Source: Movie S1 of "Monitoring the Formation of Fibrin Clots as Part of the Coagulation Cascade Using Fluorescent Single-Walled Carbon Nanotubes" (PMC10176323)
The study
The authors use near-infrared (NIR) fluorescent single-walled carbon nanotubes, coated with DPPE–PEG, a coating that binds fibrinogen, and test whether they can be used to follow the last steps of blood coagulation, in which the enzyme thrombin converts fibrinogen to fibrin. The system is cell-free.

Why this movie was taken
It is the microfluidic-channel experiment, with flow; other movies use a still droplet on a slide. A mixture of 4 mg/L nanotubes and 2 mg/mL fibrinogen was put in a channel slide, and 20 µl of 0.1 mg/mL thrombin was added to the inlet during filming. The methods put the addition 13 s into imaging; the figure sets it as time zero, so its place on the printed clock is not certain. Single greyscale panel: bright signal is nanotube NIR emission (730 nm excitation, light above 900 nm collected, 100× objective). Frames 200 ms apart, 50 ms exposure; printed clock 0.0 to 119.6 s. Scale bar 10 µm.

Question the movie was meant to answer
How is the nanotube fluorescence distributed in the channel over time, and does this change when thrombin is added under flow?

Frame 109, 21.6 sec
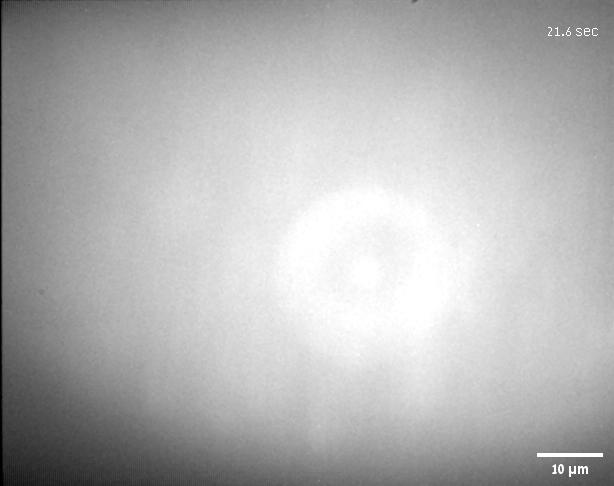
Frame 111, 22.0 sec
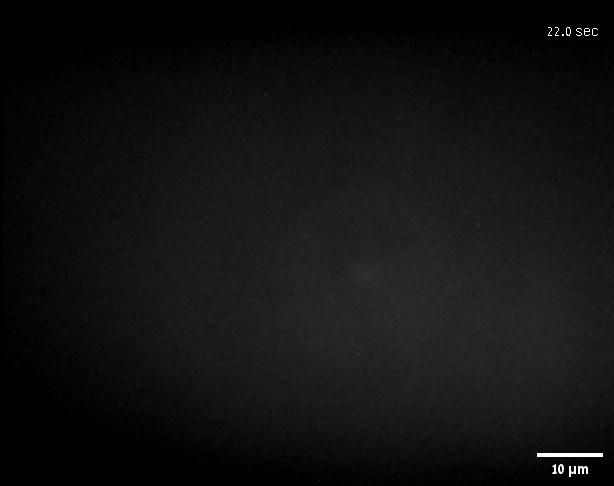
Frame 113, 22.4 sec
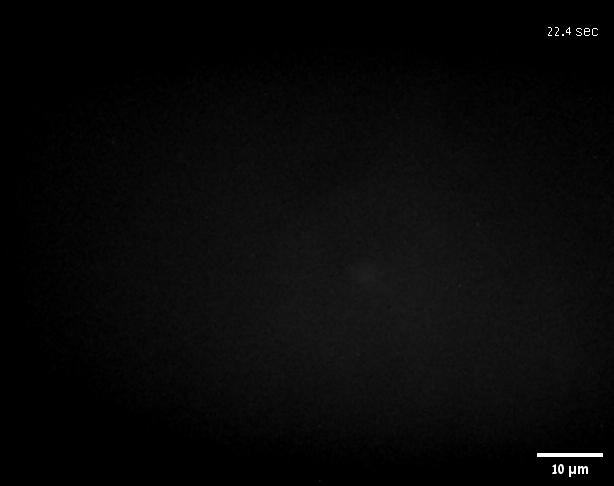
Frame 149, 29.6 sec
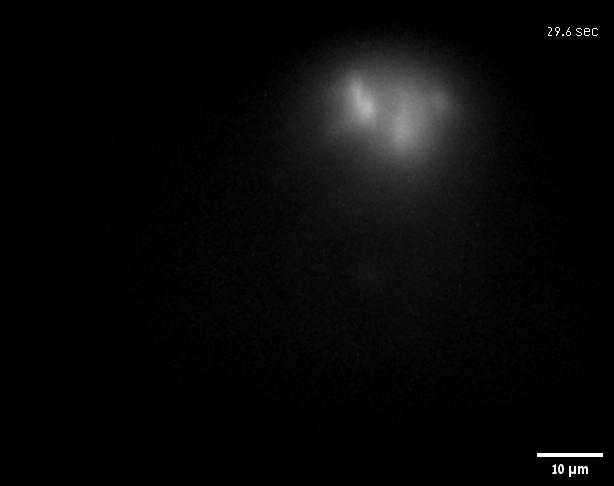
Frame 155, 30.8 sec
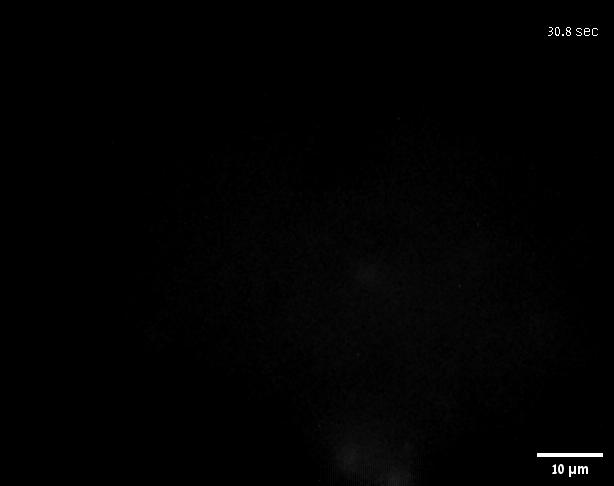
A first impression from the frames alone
Flow is faster after the collapse than just before it, suggesting release of an upstream obstruction or a second push. Frames: tubes slow to about 16 µm/s by 21 s, yet after the surge that ends the haze, bodies travel at about 35–42 µm/s from 27 to 42 s and only then decline to about 17 µm/s near 55 s. A single inlet push that is running down should not give this rebound. Inference: partial clotting near the inlet may have raised resistance until it broke, freeing fast flow and clot fragments together; a second pipette stroke is a simpler alternative. Clumps riding nearer the fast mid-channel than the earlier specks could also contribute.

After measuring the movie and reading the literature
Flow speeds up again after a second surge
In this one clotting-channel movie, fluid surges as the glowing haze is swept away and what drifts past afterwards moves faster for about 20 seconds, most simply because liquid was pushed in again by hand; no clot is seen to block or break.

Two tests that would settle the cause, an inlet pressure or pipetting record and tracers at known depth, cannot be run from the movie. The substitute I could run, small sharp spots only, came out weaker than the first reader's claim.

The reader saw nanotubes slow to about 16 um/s before the haze vanished and clumps then pass at 35-42. Those numbers hold, after correcting a trap: the printed clock is even but the frames are not. Correlation before flow peaks every 3.25 frames, rigid clumps step long-long-short, and one fitted phase predicts 14 of 17 short steps. Corrected, specks run at 16 um/s by 21 s and clumps at 39-49 from 29 to 42 s, then 17 by 55 s.

How far that means faster flow is less sure. Specks had already swung from 16 to 34 um/s before the collapse; only 5 of 10 clump passages beat 34. The fastest bodies are blurred ones away from the focal plane, and two bodies in one field can differ 1.5-fold. Small sharp spots give about 17-22 um/s just before, 26-32 at 27-34 s, 36-40 at 34-43 s and 21-22 near 55 s. So a modest rebound, about 1.2-1.9-fold, remains at similar focus.

The surge is clearer. In frame 109 specks become streaks within a 50 ms exposure, roughly 450 um/s or more by comparison with simulated streaks. Within 0.4 s the field mean falls from 192 to 20. Flow spikes and nearly tube-free fluid arrives. An earlier surge at 12.4 s, at the stated thrombin addition, also washes specks out and decays, before clotting could have blocked anything. A second push at the inlet, then a draining level, is the simplest account (about 70%, inference); decay of gravity-driven flow with falling head is established. Against it, the paper reports one addition, clump speed does not fall smoothly, and 22-27 s is essentially unmeasured. Depth alone may explain most of the rebound (about 15%). Release of an inlet clot would need stored pressure to make a spike (about 12%); nothing is seen blocking or breaking.

The paper gives no speeds and no second push. S1 is its only channel movie, so n is one movie with two surges; droplets cannot test it.

I score it low. Its use is a caution: flow in S1 was pulsed and unevenly timed, so clump arrival there should not be read as clotting kinetics.

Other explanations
1) Depth and sampling account for most of the rebound, with no lasting change in flow: about 15%. For: blurred bodies are fastest; small sharp spots rise only about 1.2-1.9x, and at 27-34 s move no faster than specks did at 17-19 s. Against: these sharp spots still rise then fall back to about 22 by 55 s. The spike at 21.6 s stands apart from this.
2) Release of a partial clot block upstream: about 12%. For: thrombin and fibrinogen at these doses can plausibly gel near the inlet in seconds; clumps follow within about 6 s; specks were slow just before. Against: under steady head a release gives a step, so a spike needs stored pressure; the first surge needs no block; 0 bodies are seen blocking or breaking. Not excluded.
3) Other (slide bump, bubble, thinner fluid after clotting): about 3%. The static ring pattern does not shift and motion stays along one axis.
Uneven frame timing can falsify single-pair speeds 2x but does not create the rebound, which survives correction.

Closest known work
PMC12122956 (opened, passages only), nearest: gravity-driven flow falls as hydraulic head runs down. Same: slowing after loading. Differs: no clotting, no second push, no spike.
PMC10176323 (source, opened): clumps under flow, no speeds.
PMC6748893 (not opened, search abstract): resistance to flow of clots under arterial shear. Differs: platelet clots on a surface.
PMC12520524 (not opened, search abstract): fatigue rupture of fibrin under pulsatile load. Differs: network mechanics, no channel speed record.
Six searches showed no paper on this specific rebound in the titles and openings returned. What is left as new is only a description of how this one movie was perfused and timed.

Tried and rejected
Wide sideways search in whole-field correlation gave false peaks; replaced by restricted search. Equal 0.2 s intervals rejected after the 2:1 cadence appeared. Automatic linking of faint specks gave 90 forward triplets against 15 reversed, many duplicated or on clump edges, so it was replaced by the small-spot correlation with a pre-collapse control and a reversed null. That test weakened my first reading from 2.5x to about 1.2-1.9x. A speck in frames 207, 209 and 211 was dropped as it is missing in 208 and 210. Diffuse patches at 22-27 s gave no usable track. Cadence in S2 was weak (3.67) and in S5 untestable. Saturation up to 2.9% of pixels does not explain streaks.

